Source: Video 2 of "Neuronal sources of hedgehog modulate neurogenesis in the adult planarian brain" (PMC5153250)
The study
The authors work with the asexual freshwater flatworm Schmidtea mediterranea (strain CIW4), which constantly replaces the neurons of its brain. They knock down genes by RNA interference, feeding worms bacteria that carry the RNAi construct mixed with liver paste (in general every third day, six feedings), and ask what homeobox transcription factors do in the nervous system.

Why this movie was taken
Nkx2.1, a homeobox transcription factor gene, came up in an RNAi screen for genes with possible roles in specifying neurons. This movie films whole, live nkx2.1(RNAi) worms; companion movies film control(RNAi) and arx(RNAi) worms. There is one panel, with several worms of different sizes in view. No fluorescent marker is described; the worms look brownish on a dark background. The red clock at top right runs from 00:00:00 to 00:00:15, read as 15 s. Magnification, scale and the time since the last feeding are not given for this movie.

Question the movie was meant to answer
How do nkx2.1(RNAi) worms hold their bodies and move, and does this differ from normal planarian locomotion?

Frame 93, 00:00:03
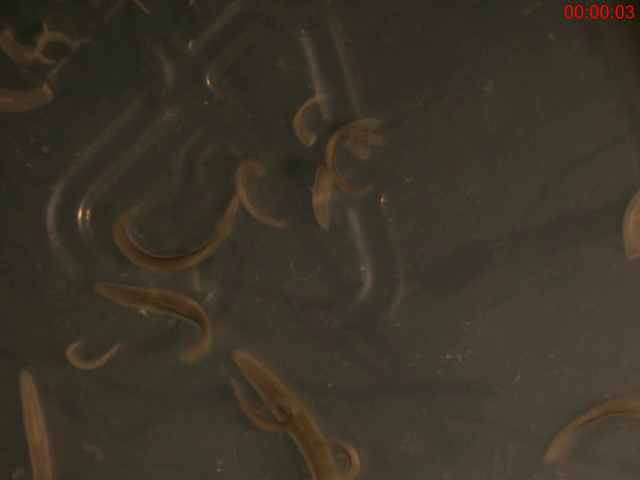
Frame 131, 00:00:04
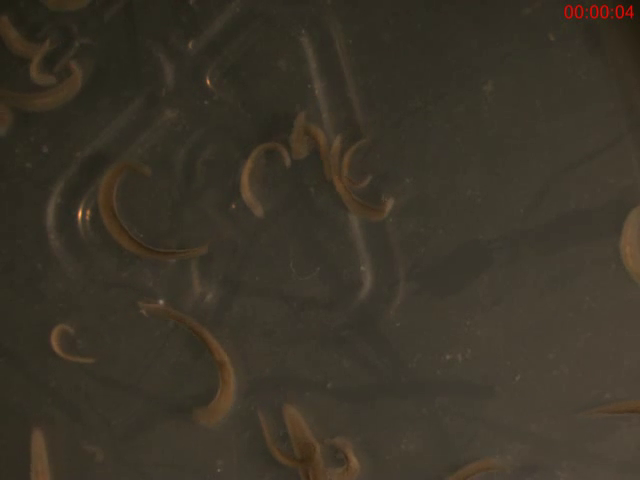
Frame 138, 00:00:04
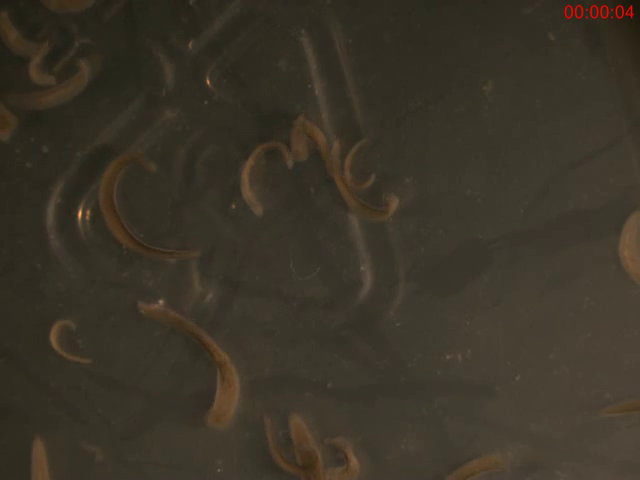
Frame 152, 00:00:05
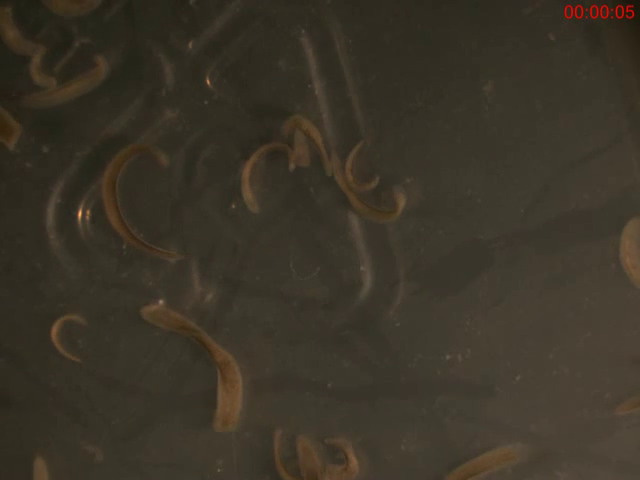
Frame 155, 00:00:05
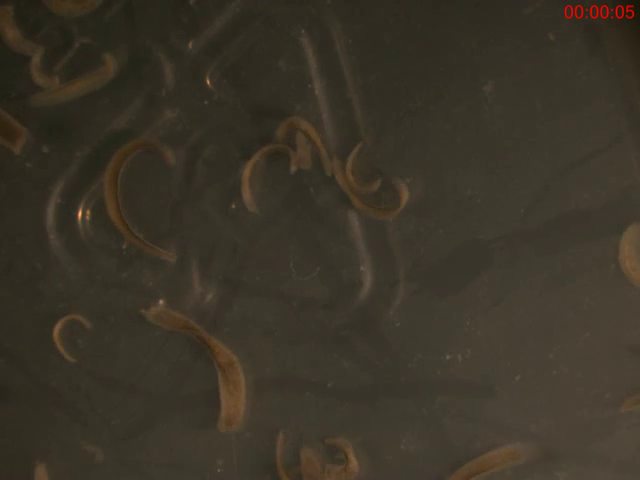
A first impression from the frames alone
Circling may be a mechanical result of gliding on edge, with loss of ventral-down orientation as the primary defect. Seen: circling worms are thin and bent and move smoothly head first, while worms that become broad go almost straight (the worm at the side, the follower, the broad worm after leaving the arch). Known: planarian locomotory cilia are dense ventrally and sparse dorsally. Inference: a worm on its edge has thrust mainly along one side of its outline, which could turn it without a persistent muscle command. The notes assume that biased tone comes first. The opposite order, in which posture relative to the substrate is lost and circling follows, fits the link between narrowness and turning equally well and would explain opposite turning senses.

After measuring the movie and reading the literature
Worms on their edge circle, bent backwards
Flatworms lacking nkx2.1 that tip onto one side glide in tight circles, as the authors already wrote; this film shows that bend and turning go together but cannot prove which comes first.

The first reader saw that thin, bent nkx2.1(RNAi) worms circle while worms that become broad go nearly straight, and proposed that lost ventral-down posture is primary and lopsided ciliary thrust causes the turning. What would decide this (a side view, stopped cilia, onset of the phenotype) is not in the film.

The observation holds. Of 13 strongly bent tracks, 12 turn at 22-59 degrees per second, 7 clockwise and 5 counter-clockwise; 2 of 2 clean broad tracks turn at 6 or less. Tracks include repeats of the same worms. The isolated worm made 2.3 turns alone, head first. Control and arx(RNAi) worms do not circle. All 7 very narrow tracks turn, but narrowness alone does not separate the others.

Half of the interpretation is right and already printed: the authors write that some of these worms end up on their lateral edge, 'causing these animals to move in tight circles'. The other half, the order of events, is not established. The paper puts muscular head flexion first, in all animals, with edge posture only in some. The film fits this in part: the bend stays one-sided and is stronger in the head half in 13 of 13 bent tracks, 2 worms hold a bend near 190-200 degrees while nearly still, and 2 worms roll back to broad and straighter, front end first.

Several measurements go the other way. Turning preceded bending in 5 of 6 tracks long enough to test, and bend clearly led in none. Brown pigment, presumably dorsal, lay toward the inside in 11 of 13 bent tracks, but not in the two slow worms, and a broad twisted worm showed the same shift, so pigment is not a secure marker of roll. Blunt fronts, expected if the head points up, were visible by eye but not separable by measurement.

Seen, then: bend and turning go together, in both senses, in this one movie. Not tested: muscle tone, roll angle, ciliary flow, and cause. The figures for nkx2.1(RNAi) that I opened show neuron losses and non-losses, not behaviour. Since locomotory cilia are on the ventral epidermis, extra torque on an edge-gliding worm is plausible.

My conclusion: the main causal link was published with the movie; a standing dorsal bend as the first defect is about 65% likely, lost orientation as the first defect about 18%. The nearest paper is the source itself; only turn rates and the unresolved timing remain, and nothing similar turned up in the searches.

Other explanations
(a) Lost ventral-down orientation is primary and lopsided ciliary thrust bends and turns the worm (first reader). For: all 7 very narrow tracks turn; the ventral epidermis is multiciliated and propels the worm and would lie on the outside of the curve; turning precedes bending in 5 of 6 tracks. Against: 2 nearly still worms keep the bend (posture uncertain), 2 worms re-right, and the authors report head flexion in all animals but edge posture only in some. About 18%.
(b) Thrust on the convex side adds to a turn begun by muscular bend. Not excluded; the timing result favours some contribution. About 45% as a contributor (overlaps with the best explanation).
(c) Flat, ventral-down worms with left/right muscle bias. Against: opposite senses, narrow outlines, pigment usually inside. About 10%, since pigment is not a specific marker.
(d) Collisions or dish scratches. Against: the isolated worm makes 2.3 turns alone (1 worm). About 3%.
(e) Ordinary righting. One control is transiently narrow and bent; it does not explain 15 s of circling. About 4%.

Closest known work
Nearest: PMC5153250 (source paper, opened): same movie, same edge-to-circling statement. What is left: turn rates, both turning senses, head-weighted bend, the uncertain timing, and the untested idea of ciliary thrust. PMC4799839 (opened): ventral multiciliated epidermis propels S. mediterranea; no edge gliding in passages read. PMC5055395 (opened): an nkx2 gene unaffected by hh/ptc RNAi; no matching behaviour. PMC4214590 (opened): coe(RNAi) impairs light avoidance; no circling in passages read. PMC10545109 (opened): bmp4 and axes; no edge locomotion in passages read. PMC6894859, PMC9510629, PMC10078920: not opened, seen in search listings only.

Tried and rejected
Front squareness: few independent worms, several failed fits, inconclusive. Pigment side as a roll marker: 11 of 13 bent tracks, but fails as a specific marker (12 of 12 in a broad twisted worm). Bend leading turning: 0 of 6 tracks clearly (one worm in a check agreed). Width/length as a separator: works only below 0.09. Tracks with merged worms were not used for the broad class. No splices noticed. Nine literature searches found no separate report of edge circling.

